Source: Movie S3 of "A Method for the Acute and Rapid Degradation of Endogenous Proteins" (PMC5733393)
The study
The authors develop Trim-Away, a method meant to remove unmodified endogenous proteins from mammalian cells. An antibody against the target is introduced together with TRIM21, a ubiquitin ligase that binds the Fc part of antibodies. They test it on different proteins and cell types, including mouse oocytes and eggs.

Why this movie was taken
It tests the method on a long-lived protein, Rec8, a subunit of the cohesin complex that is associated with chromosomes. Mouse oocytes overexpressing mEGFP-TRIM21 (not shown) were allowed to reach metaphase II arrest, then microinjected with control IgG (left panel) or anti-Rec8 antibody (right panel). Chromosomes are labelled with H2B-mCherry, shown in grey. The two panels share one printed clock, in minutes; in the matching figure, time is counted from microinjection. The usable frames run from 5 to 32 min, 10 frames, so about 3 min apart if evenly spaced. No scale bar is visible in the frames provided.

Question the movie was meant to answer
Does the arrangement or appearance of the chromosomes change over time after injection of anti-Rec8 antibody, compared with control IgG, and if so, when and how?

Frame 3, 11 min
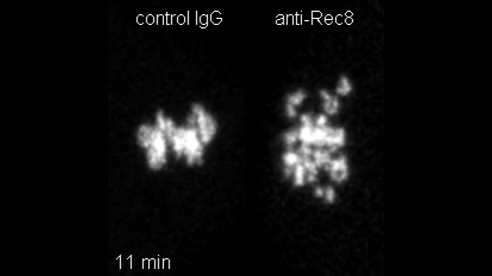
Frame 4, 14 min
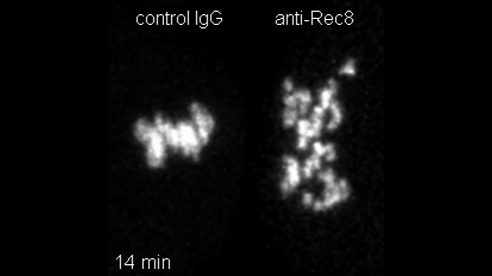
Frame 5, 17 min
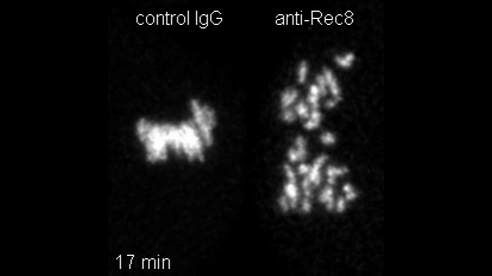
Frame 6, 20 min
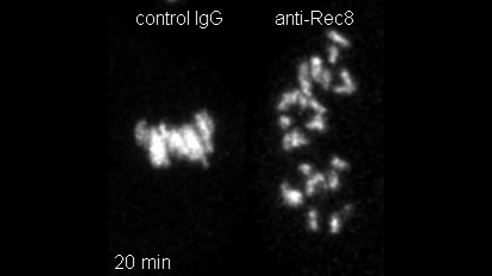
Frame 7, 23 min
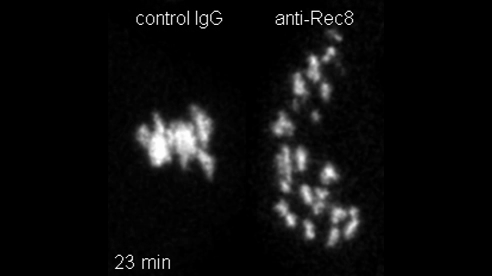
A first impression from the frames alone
An anaphase-like split comes first, then the two groups remix through the equator. Seen: the mass divides into two groups of similar size at 14-17 min. The dividing gap then shifts, refills at 26 min, reopens off-centre at 29 min and refills again at 32 min. Known: chromatids that enter anaphase II with falling Cdk1 activity normally stay apart and tighten, while tensionless kinetochores are destabilized by Aurora kinase. Inference: sisters first use their existing bipolar attachments, then error correction makes lone chromatids change partners. The order of the two phases would give the lag between loss of tension and attachment turnover in a mammalian egg, which chromosome spreads cannot show.

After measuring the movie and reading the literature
Chromatids part, then scatter; remixing not shown
In one mouse egg losing the glue protein Rec8, the chromosome halves pulled apart with a sparse middle in one frame and later spread along a longer axis with the middle occupied again, but no individual half could be followed from one side to the other.

The decisive test, following single chromatids across the equator, could not be passed: 0 crossers were proven in the one egg available. Over the split, 14 to 20 min, objects match the next frame no better than a mirrored version of it.

When cohesin is removed from a metaphase II egg, nothing holds sister chromatids together against spindle pulling. The first reader proposed an anaphase-like split, then remixing as attachments are corrected.

The split is partly there. The array lengthens from about 17 um at 11 min to 22 um at 17 min. At 17 min the central fifth holds 10% of the signal (P about 0.04; 8-11% under eight settings). But 14 min shows no depletion, so 1 of 2 claimed frames supports it, and 6 of 7 frames from 14 min have gaps no deeper than random scatter.

Later the middle is occupied. The central share goes 0.19, 0.12, 0.24, 0.31, 0.31 from 20 to 32 min. No late frame alone exceeds random (0 of 3), while the rise since 17 min is suggestive (P about 0.035, frame chosen after looking). Two simulated fixed groups, symmetric about the midpoint, almost never give such a middle; asymmetric groups were not simulated. The refill-reopen-refill sequence is not supported, since a similar gap exists at 26, 29 and 32 min.

Focus loss remains open. Anti-Rec8 signal falls by a quarter after 14 min while control is flat. Signal above a followed gap stays near 270-310k, fitting two fixed groups, but the deepest gaps at 20 and 23 min give 356k and 181k, against it. Return to the equator in this egg is about as likely as not.

Egg activation is unlikely: masses do not compact, and 0 of 15 IgG and 0 of 23 mutant eggs separated, though cyclin B was not measured. Microtubules, kinetochores and Aurora were not labelled or tested, so error correction is inference.

The source paper prints this egg in Fig. 4B and reports separation, 40 chromatids and onset near 11 min. Figs. S4, S6 and S7, cited with it, show no Rec8 data. The nearest paper, PMC9858517, tracked the same manipulation in 3D: chromatids leave the equator, disperse after full loss, and about 62% of misaligned ones return after partial loss.

Verdict: weak split followed by scattering, a known behaviour. Only the order and delay would be new, and one egg at 3 min intervals cannot establish them.

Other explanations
(1) Two fixed groups, no exchange, with focus loss and unequal spreading. FOR: signal above the followed gap is 271k (17 min), then 312k, 295k, 304k (26, 29, 32) while below falls 374k to 226-231k; total loss is absent in the control. AGAINST: this holds only with chosen gaps. The deepest gaps give 356k above at 20 min and 181k at 23 min; a shallower gap at y=182 gives 307k at 23 min. The gap must also sit 34-54 px (about 5-8 um) from the array midpoint late on. About 0.35.
(2) Spindle tilt, bending or drift. FOR: the array becomes an arc; the centroid moves y=128 to 161 from 20 to 23 min. AGAINST: array ends move only about 1-12 px in that step. Sole cause about 0.2.
(3) Random scatter read as groups. FOR: 6 of 7 frames have ordinary gaps. AGAINST: central depletion at 17 min and its later rise. For the later gaps about 0.45; for the whole sequence about 0.2.
(4) Egg activation, true anaphase II. AGAINST: no compact masses by 32 min; 0 of 15 control IgG and 0 of 23 TRIM21-mutant eggs separated. Cyclin B unmeasured. About 0.05. Rivals overlap and do not sum to one.

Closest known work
Nearest: PMC9858517 (opened), Sci Adv 2023: Rec8 Trim-Away in metaphase II mouse eggs, live 3D tracking. Same: chromatids leave the equator; about 62% of misaligned ones return within 3 h after partial Rec8 loss; after full loss they disperse through the spindle, driven by microtubule dynamics. Differs: no split-then-remix order, no return percentage after full loss, no Aurora test in the passages read. What is left as new: only the order and timing after full loss, which this movie does not establish.
PMC3149067 (opened): scattering of chromatids in human cells after prolonged metaphase, reduced by suppressing microtubule dynamics; cohesion loss there is partial and uncoordinated.
PMC3969274 (opened): cohesion loss with high Cdk1 in mouse oocytes and embryos reactivates the checkpoint. It cites Oliveira 2010 (cohesin cleavage and Cdk inhibition), not returned by the searches and not read: a lead only.
PMC8629431, PMC8013787 (opened) and review PMC10003635 (opened): related, no such behaviour in the passages read.

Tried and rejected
Object matching: before 20 min no better than a mirrored next frame (17 to 20 min: 9.3 px real, 9.2-9.3 null), so identity is lost across the split. From 20 to 23 min image correlation is only slightly above the flipped null (0.47 against 0.42); from 23 min on it is clearly above (0.50-0.55 against 0.18-0.32). My first report overstated continuity at 20-23 min. Colour overlays showed no unambiguous crosser. The 20-23 min swing (signal below y=140 rises 219k to 378k) could be crossing, but coincides with a centroid shift and a low lower-group signal, so it was not counted. Near-constant signal above the gap was first taken as strong support for no exchange; the deepest gaps at 20 and 23 min contradict it. The printed label was masked, hiding some chromatids at 29-32 min.

